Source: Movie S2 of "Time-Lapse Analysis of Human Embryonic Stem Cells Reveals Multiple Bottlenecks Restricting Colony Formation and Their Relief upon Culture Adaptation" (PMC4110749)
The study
The authors film single human embryonic stem cells after plating, track each cell and its descendants, and compare karyotypically normal sublines with karyotypically abnormal "adapted" sublines that arose spontaneously during culture.

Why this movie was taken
It shows the adapted subline H7.s6 (47,XX,+1,der(6)t(6;17)); a companion movie shows the normal subline H7.s14. Cells were sorted for SSEA3, a surface marker of undifferentiated cells, dissociated to single cells and plated at low density, without Y-27632 (a ROCK inhibitor used in other movies). Transmitted-light greyscale images (the exact contrast method is not stated), Olympus IX70, 37°C, 5% CO2, no fluorescent marker. One frame every 10 min for 72 h from plating; clock printed as h:min. No scale given. Initial cells are circled in yellow and numbered 1–12. The first frame shows the field alone; the last shows it above reconstructed lineage trees (vertical axis: plating time in h; numbers match the initial cells; red crosses mark cell death). "C" plus a number labels a colony by its cell of origin.

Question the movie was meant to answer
What happens to each plated adapted cell and its descendants over 72 h?

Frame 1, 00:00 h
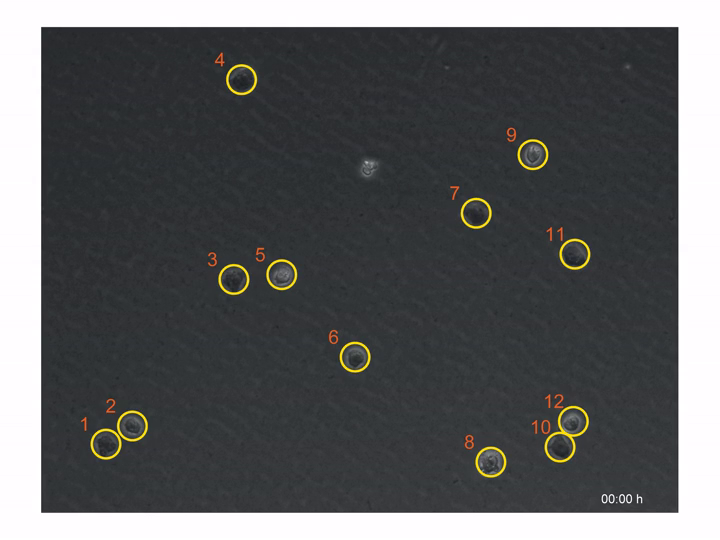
Human embryonic stem cells normally live as a tight epithelium: E-cadherin joins each cell to its neighbours, integrins anchor it to the matrix, and both restrain actomyosin and support survival. In other work, breaking these junctions into single cells sets off Rho/ROCK-driven myosin contraction, with blebbing that hinders attachment (PMC6414319) and often apoptosis. No ROCK inhibitor protects the cells here, so each founder must attach, spread, re-enter the cycle and keep its daughters alive largely on its own. The movie asks how many manage it in H7.s6, whose extra chromosome 1 and rearranged 6;17 chromosome arose in culture. Such variants are generally thought to be selected because they pass these bottlenecks more often; the chromosome 17 material may contribute, but this movie cannot test which gene matters.

The founders do not start alike. Founders 2, 5, 6, 8, 9 and 12 are round and refractile, as expected of dissociated cells that have not yet built adhesions, whereas 1, 3, 4, 7, 10 and 11 are already darker, less refractile and less regular in outline, so they have probably begun to settle and flatten before recording started. None has a broad lamella. Most sit alone; 1 and 2, 10 and 12, and to a lesser degree 3 and 5 lie close enough that they could soon meet, though contact is not clear. An unnumbered, irregular bright body is probably a dead cell or debris. Shape alone does not yet tell survivors from doomed cells.

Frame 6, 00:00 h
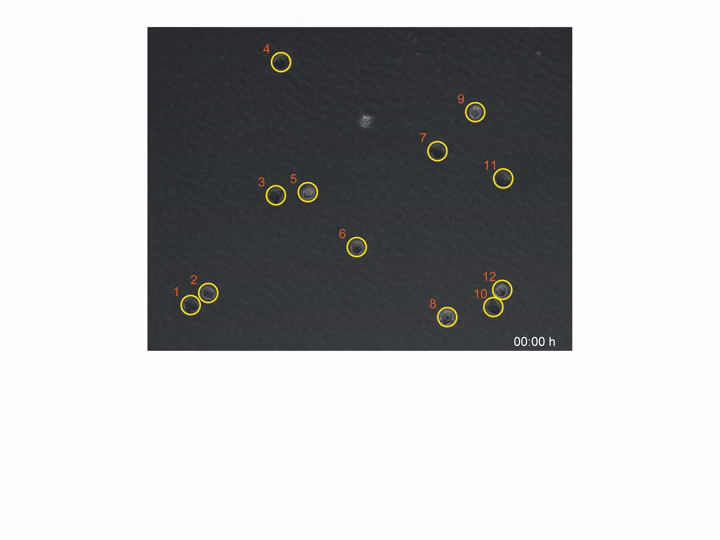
The founders have not changed: the clock still reads 00:00 h, and all twelve are the same cells in the same arrangement. They look smaller and closer together only because the whole field has been scaled down, so this is neither cell shrinkage, as in apoptosis, nor migration toward neighbours. With no time elapsed, spreading, division and death all remain untested, and this frame is the baseline for judging them. Pairs 1 and 2, and 10 and 12, are still the founders best placed to form early cell–cell contacts, but nothing yet shows that they have done so.

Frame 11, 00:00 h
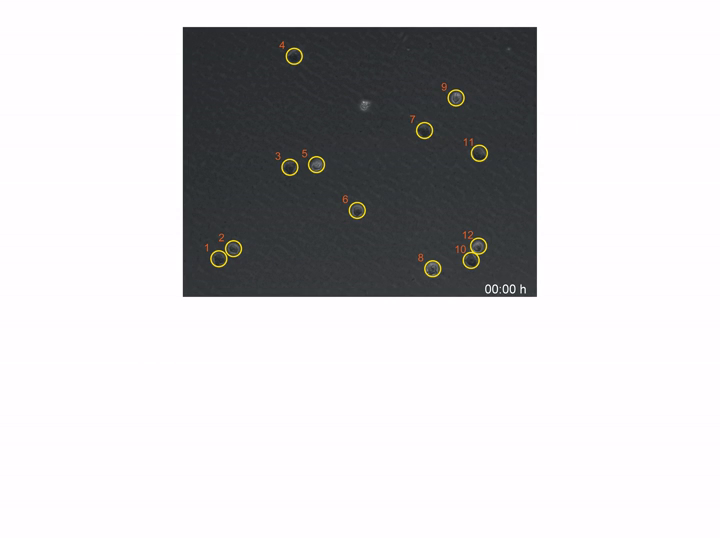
The founders have still not changed: the clock remains at 00:00 h, and the spacing between all twelve cells shrinks in proportion with the field, so this is further rescaling and not migration or loss of cell volume. No division or death can be judged yet.

The founders still differ in how they refract light: 5, 8 and 9 look brighter and more textured than 3, 7 and 11. This probably reflects cell height, with the bright cells still rounded up off the substrate and the dark ones already settling onto it. It should not be read as a sign of viability, because a single time point cannot separate a healthy rounded cell from one already committed to apoptosis.

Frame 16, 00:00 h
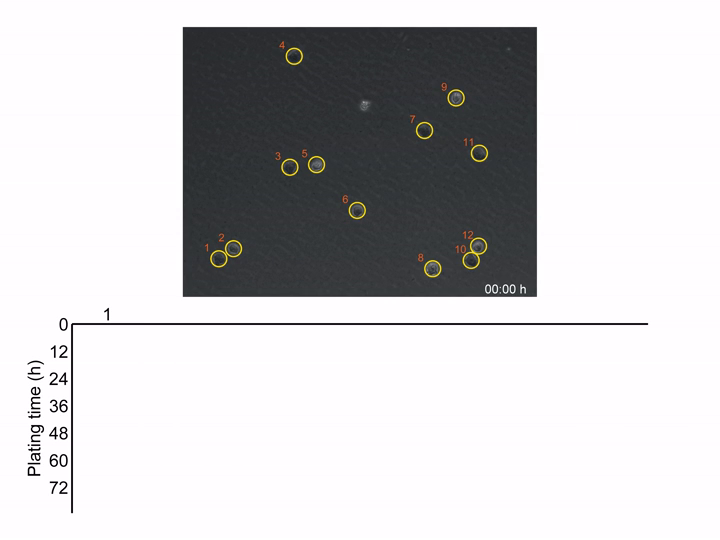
The founders have not changed: the clock still reads 00:00 h, and all twelve remain in the same places, so no time has passed in which a cell could spread further, divide or die. What is new is an empty lineage chart, running from 0 to beyond 72 h of plating time, with only founder 1 entered so far.

The chart matters because the final colony count hides several separate hurdles. A founder can die before dividing, survive without re-entering the cycle, or divide and then lose its daughters. Following each line of descent separates these outcomes, and also separates the delay before the first division, which probably includes recovery from dissociation as well as the rest of the founder's cycle, from the later cycle times of its descendants. An advantage of H7.s6 could lie at any of these steps, and nothing yet shows which.

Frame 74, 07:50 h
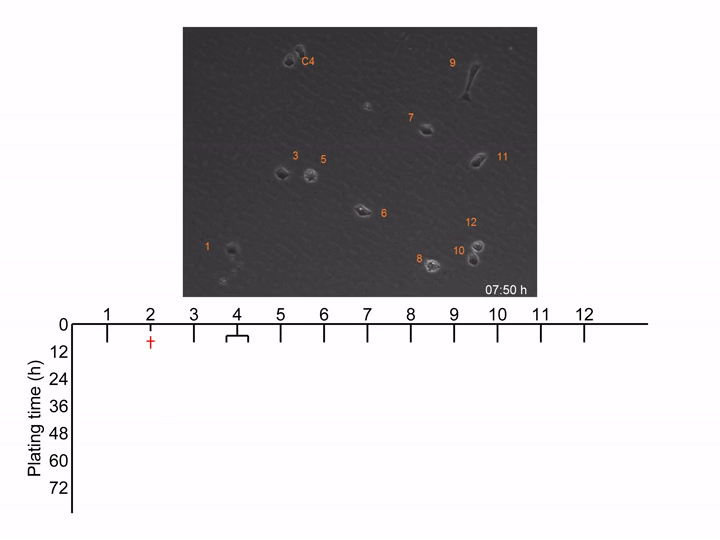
Most founders have now attached and spread: integrin adhesions to the matrix are probably letting actin push out lamellae. The six less refractile founders, 1, 3, 4, 7, 10 and 11, lead: they are already flat and angular within the first 10–20 min, so their look at plating probably did reflect early settling. Founder 9 was still round at 01:20 h, but later elongated and crawled away, so slow spreading is not fatal.

Founder 2 fails this step. It never flattens, shrinks to a small bright body and is scored dead at 03:10 h, leaving fragments beside founder 1 by 04:40 h. This fits dissociation-induced apoptosis, though anoikis or sorting damage could look the same.

Founder 4 spreads, rounds up for mitosis at 04:40 h and is scored as divided about half an hour later, with two adjoining daughters, C4, clear by 06:10 h. Human embryonic stem cell cycles usually last well over twelve hours, so it was probably plated in late S or G2; this early division is not evidence of faster cycling. Founders 5 and 8 now have knobbly outlines, possibly blebbing, and 12 is still rounded, but all three remain alive in the chart.

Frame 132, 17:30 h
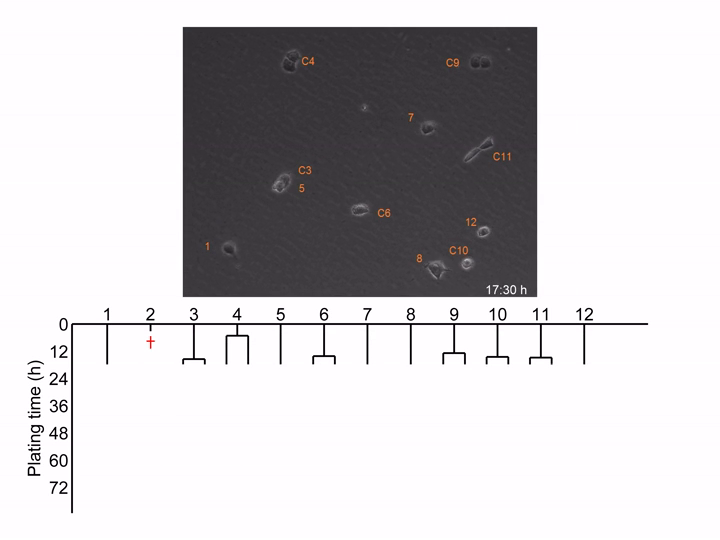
Five more founders complete their first cell cycle in a narrow window, and no founder dies. Founder 9 retracts its long processes and rounds up for mitosis at 12:40 h; 6 has divided by 14:20 h, when 10 and 11 are rounded, and C3, C10 and C11 are all scored by 15:50 h. This clustering could reflect a shared recovery delay after dissociation, but with so few cells it could be chance.

Daughters mostly stay beside each other, probably through E-cadherin contacts: C9 respreads as a flat pair, while C11 forms an elongated pair joined end to end. C10's two cells are hard to resolve.

Founder 5 closes on 3 and touches it by 14:20 h, so this cluster has mixed ancestry. Founders 10 and 12 instead drift apart, so proximity does not guarantee lasting adhesion. Founder 8 loses its knobbly outline and spreads, so possible blebbing was not fatal. Founders 1, 5, 7, 8 and 12 survive undivided.

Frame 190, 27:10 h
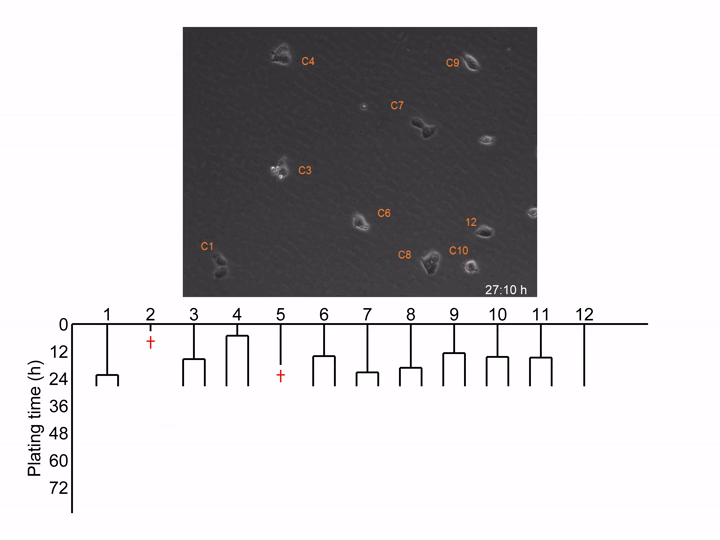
Most of the founders have now completed a first cell cycle, but no daughter has divided again. Founder 8 retracts its processes and is round for mitosis by 18:50 h; 7 has divided by about 21 h, and 1 is rounded and scored as dividing at 22:20 h. Nine of twelve founders have divided; 12 survives undivided. C4's daughters remain undivided about 22 h after birth, strengthening the view that founder 4 simply entered late in its cycle.

Founder 5 is scored dead at 18:00 h, when its rounded body turns into bright lobes lying on C3; contact alone did not save it. The beads that stand out from C3 at 27:10 h are therefore probably clinging remnants of 5, though blebbing of C3 itself is possible; both C3 cells are still scored alive.

C11's daughters part, touch again at 20:40 h, then separate, one reaching the field's edge by 27:10 h. Their motility evidently overcomes weak or immature junctions, so sisters need not form one colony. C7 stays joined, while C10 remains compact and barely spread, possibly poorly attached.

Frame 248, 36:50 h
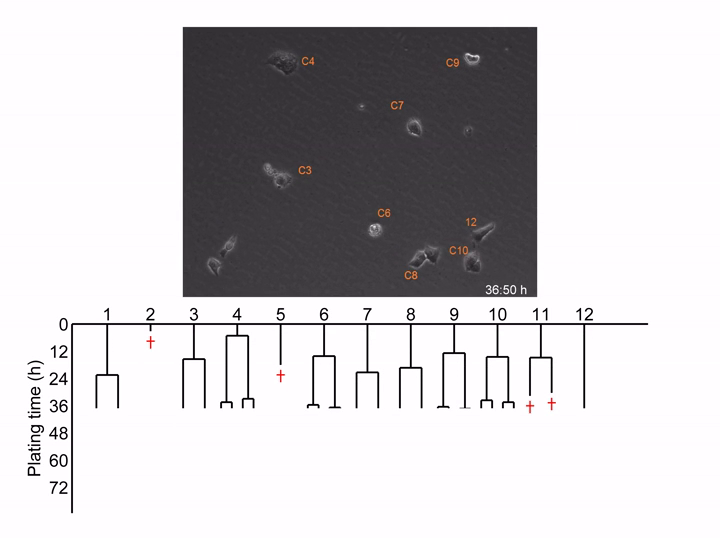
The surviving lineages now diverge: four enter a second round of division, while one leaves the record. C4, C6, C9 and C10 divide again between 32:40 and about 37 h, each sister pair within an hour and a half, consistent with inherited cycle timing; in other human embryonic stem cells, sisters also tend to share G1 length, though not always (PMC6782112). Cycles read from the chart are roughly 19–24 h in C6, C9 and C10 but about 28 h in C4, whose daughters were born early and perhaps carried the post-plating recovery delay.

C10 spreads after dividing, so its compactness, which I had suspected meant poor attachment, did not prevent proliferation. C9 rounds up by 30:30 h, six hours before its divisions are scored, and C6 is also rounded, so their four cells cannot be resolved.

One of C11's daughters shrinks to a remnant and is scored dead at 31:40 h. The other is scored dead at 30:20 h, just as it crawls out of the field still elongated, so its death is not seen. Isolation may have cost the first its survival signals, but C1's sisters also part and rejoin, and both live. Founder 12 remains motile and undivided, so a solitary cell can also persist.

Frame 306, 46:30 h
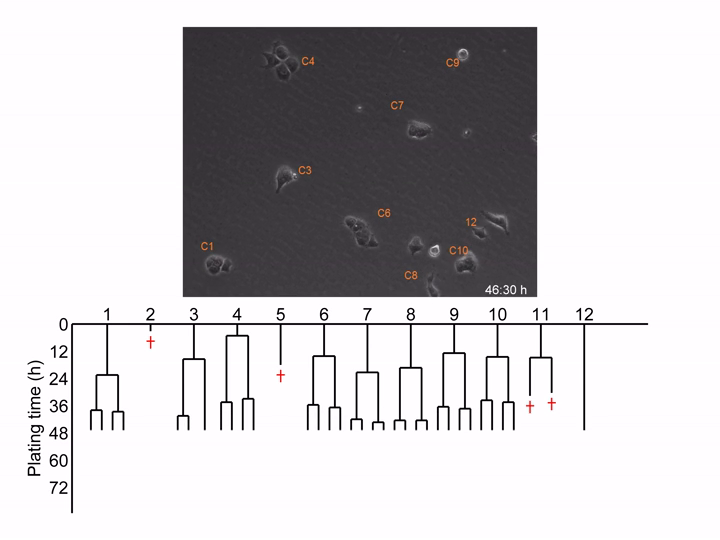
The adapted cells pass a second hurdle: no further cell is scored dead, and every surviving lineage except 12 has entered a second round of division. Both daughters divide in C1, C7 and C8, each sister pair within about 1.5 h, which strengthens the case for inherited timing. C3 is the exception: one daughter divides near 40 h while her sister remains undivided at 31 h old, so shared ancestry does not fix cycle length. Cycles in the chart range from about 15–16 h in C1 to 25 h in C3's dividing daughter.

After division, the cells respread in different ways. C4 and C6 flatten into cohesive groups, probably as integrin and E-cadherin adhesions rebuild. C8's progeny scatter, one staying bright and round, and only three of four are distinct. C9 stays rounded and shifts position, probably poorly attached, so its four scored cells are uncertain.

A cell crawls in beside 12 from outside the field, entering near 39–42 h along the same stretch of edge by which a C11 daughter left at about 30 h. It could be that daughter returning or an unrelated cell; the chart still scores 12 as undivided, so local crowding need not mean clonal growth.

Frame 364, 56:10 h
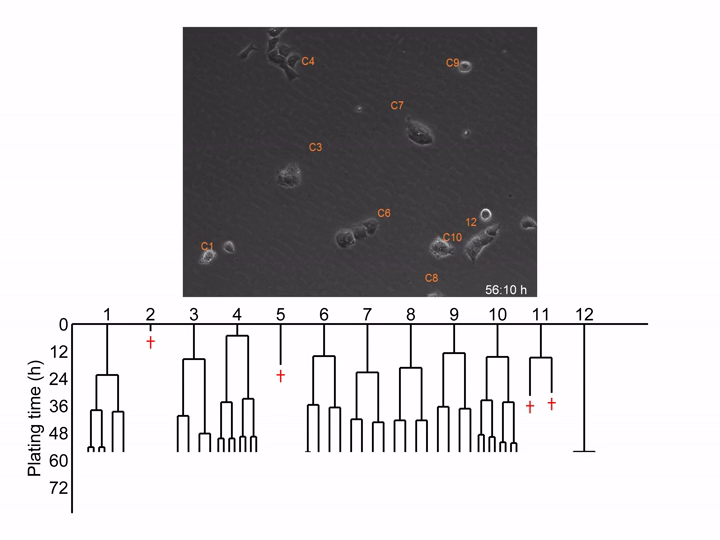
Two lineages now divide faster, and no death is scored. All four cells in C4 divide at about 49–50 h and all four in C10 at about 48–52 h, after cycles of roughly 15–18 h in the chart, against about 28 and 19 h for the previous generation. Recovery from plating may be ending, though the lineages dividing first are inevitably the quickest, and C1 does not fit: one of its sister pairs divides near 54 h, after 16–17 h, no quicker than its mother. Its cousins wait, again favouring inherited timing. C3's slow daughter divides near 48 h, so she was delayed, not arrested.

Founder 12 rounds up by 55:10 h and is scored dividing at 56:00 h, which fits mitosis: long delay was not permanent exit from the cycle.

Cells of C8 crawl into C10; the merged group then splits, and part joins the cells beside 12, so these colonies are no longer reliably clonal. C4 rounds up, scatters and respreads loosely, whereas C7 stays compact. C9 remains rounded, and C1's six scored cells are gathered into just two bodies, so survival in both is uncertain.

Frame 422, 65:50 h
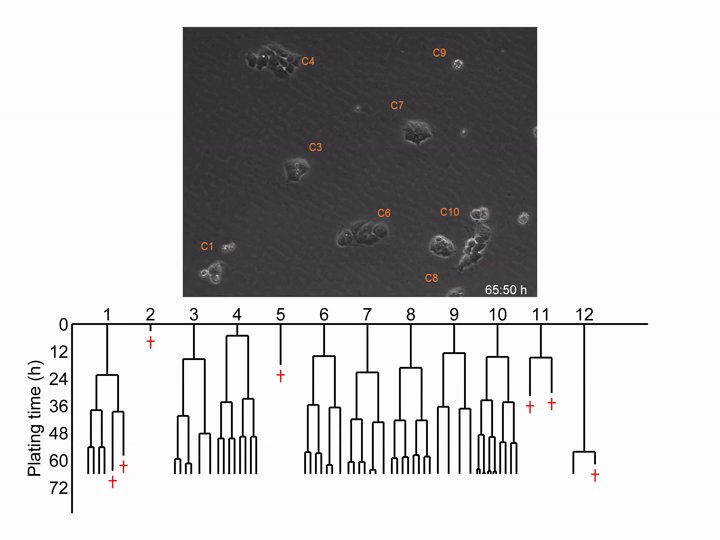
Proliferation and death now run side by side: most lineages enter a third round of division, while three cells die, the first losses scored since 32 h. All four cells divide in C8, with bright rounding visible in the group that had merged with C10 and in the cells at the field's edge; three of four divide in C6 and C7, and the older pair in C3. Cycles shorten in C8 (about 23 to 15–17 h) and C3's older pair (25 to 19–21 h), but not in C6 (21–25 h), so faster cycling is common, not universal. C10 begins a fourth round near 65 h, after only about 15–16 h.

The C1 sisters that had lagged behind their cousins are scored dead at 58:00 and 64:40 h; the one lying apart rounds up by 63:30 h and breaks into small fragments by 65:10 h. Their delay may thus have reflected shared stress or damage, as well as inherited timing. One of 12's daughters becomes a cluster of bright beads about 6 h after birth, suggesting apoptosis, so dividing does not secure a lineage. An untracked neighbour breaks up in the same way an hour earlier, so local conditions may contribute.

C4's straggler rejoins and C6's two groups merge, probably rebuilding E-cadherin contacts. C9 remains a small rounded body, its four scored cells undivided for about 29 h, so arrest or unrecognised death is possible.

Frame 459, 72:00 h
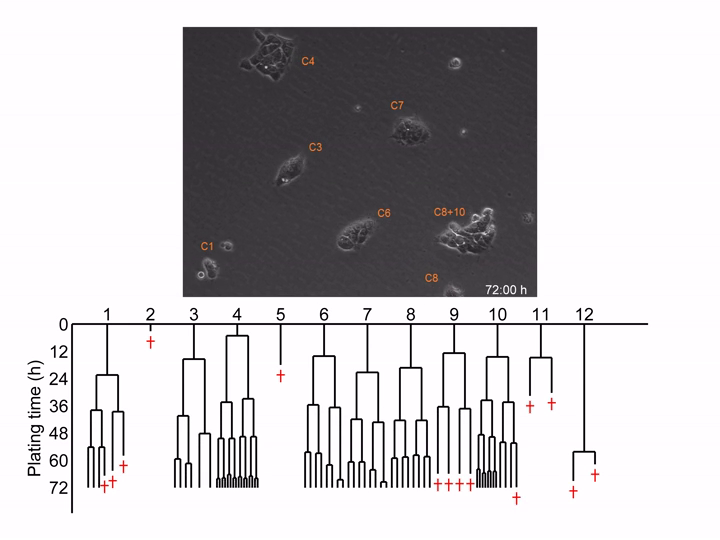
The field ends with proliferation concentrated in a few lineages while weak ones die out. All eight C4 cells divide at about 66–69 h, after roughly 16–19 h, so their faster cycle persists for a second generation. C4 loosens and sheds cells as they divide, then rejoins as a spread, bright-bordered sheet, probably by rebuilding adhesions. C6 and C7 complete their third round, while C8 cells rejoin C10 in a cohesive, mixed-ancestry group.

All four C9 cells are scored dead together at 66:00 h, but their small round body barely changes, so this probably recognises earlier loss, not synchronous death. Founder 12's last daughter is scored dead at 69:10 h, ending that line; C1 and C10 each lose one more cell.

Ten of twelve founders divided, but only seven have scored living descendants, so losses after division matter as well as failure at plating, even though one C11 daughter may only have left the field. C4 and C10, with sixteen and eleven scored cells, outgrow C1 with three, so adapted cells remain heterogeneous; any advantage over normal cells needs the companion movie.

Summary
Dissociated human embryonic stem cells must attach, re-enter the cycle and keep their daughters alive, normally aided by integrin and E-cadherin adhesion. At 0 h half of the twelve H7.s6 founders were round and refractile, and half already looked settled. Most had spread by 7:50 h, but founder 2 shrank and was scored dead at 3:10 h, and founder 5 at 18:00 h. Founder 4 divided near 5 h, eight others between about 12 and 23 h, and founder 12 only near 56 h. Second divisions occurred mainly at 32–44 h. C4 and C10 then divided again at 48–52 h after shorter cycles, and other lineages followed. Several groups became cohesive, probably as junctions rebuilt, while C8 cells scattered and some joined C10. Losses continued: C11 was scored lost by 31:40 h, although one daughter had crawled out of the field, C9 was scored dead at 66:00 h, founder 12's line ended at 69:10 h, and C1 lost three cells. At 72 h, seven founders had living descendants, with C4 reaching sixteen scored cells.

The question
The movie answers this partly: the fates are described well, but some individual tracks cannot be verified. Two founders (2 and 5) die undivided, three (9, 11 and 12) divide but are scored as losing all descendants, and seven (1, 3, 4, 6, 7, 8 and 10) still have living progeny. The chart at 27:10 h shows the early failures, 46:30 h the second divisions and the scored loss of C11, and 72:00 h the final outcome. C9's cells, one C11 daughter, crowded groups and C8 cells at the field's edge rest on the authors' scoring. In the companion film of normal H7.s14, only 4 of 18 founders divide, against 10 of 12 here, and only two have living cells at 72 h. Single fields cannot show how general this difference is, and neither film shows its cause.

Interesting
1. Related cells share timing and sometimes fate. Most sister pairs divide within about two hours, and both lagging C1 sisters die. Inherited cell state or damage could explain this, as could shared surroundings; sister human embryonic stem cells often, though not always, share G1 length (PMC6782112). Timing is fairly secure outside C3, fate less so. Separating sisters after division, with CDK2-activity and p53 reporters, would test this.

2. Cycles shorten in C4 (about 28 to 15–19 h), C10 (about 19 to 15–18 h), C8 (about 23 to 15–17 h) and C3's older pair (25 to 19–21 h), but not in C6 or C1. This could mean recovery from plating or growing contact. The shortening is common but not universal, and slower cells are cut off at 72 h. Longer FUCCI filming at several densities would locate the phase that shortens.

3. C8 cells join C10, another settles at the field's edge, and an outside cell crawls in beside 12, so a cohesive colony need not be clonal. I am fairly sure of the mixing, not of any survival benefit. Multicolour founder labelling, with E-cadherin blockade, would test both.

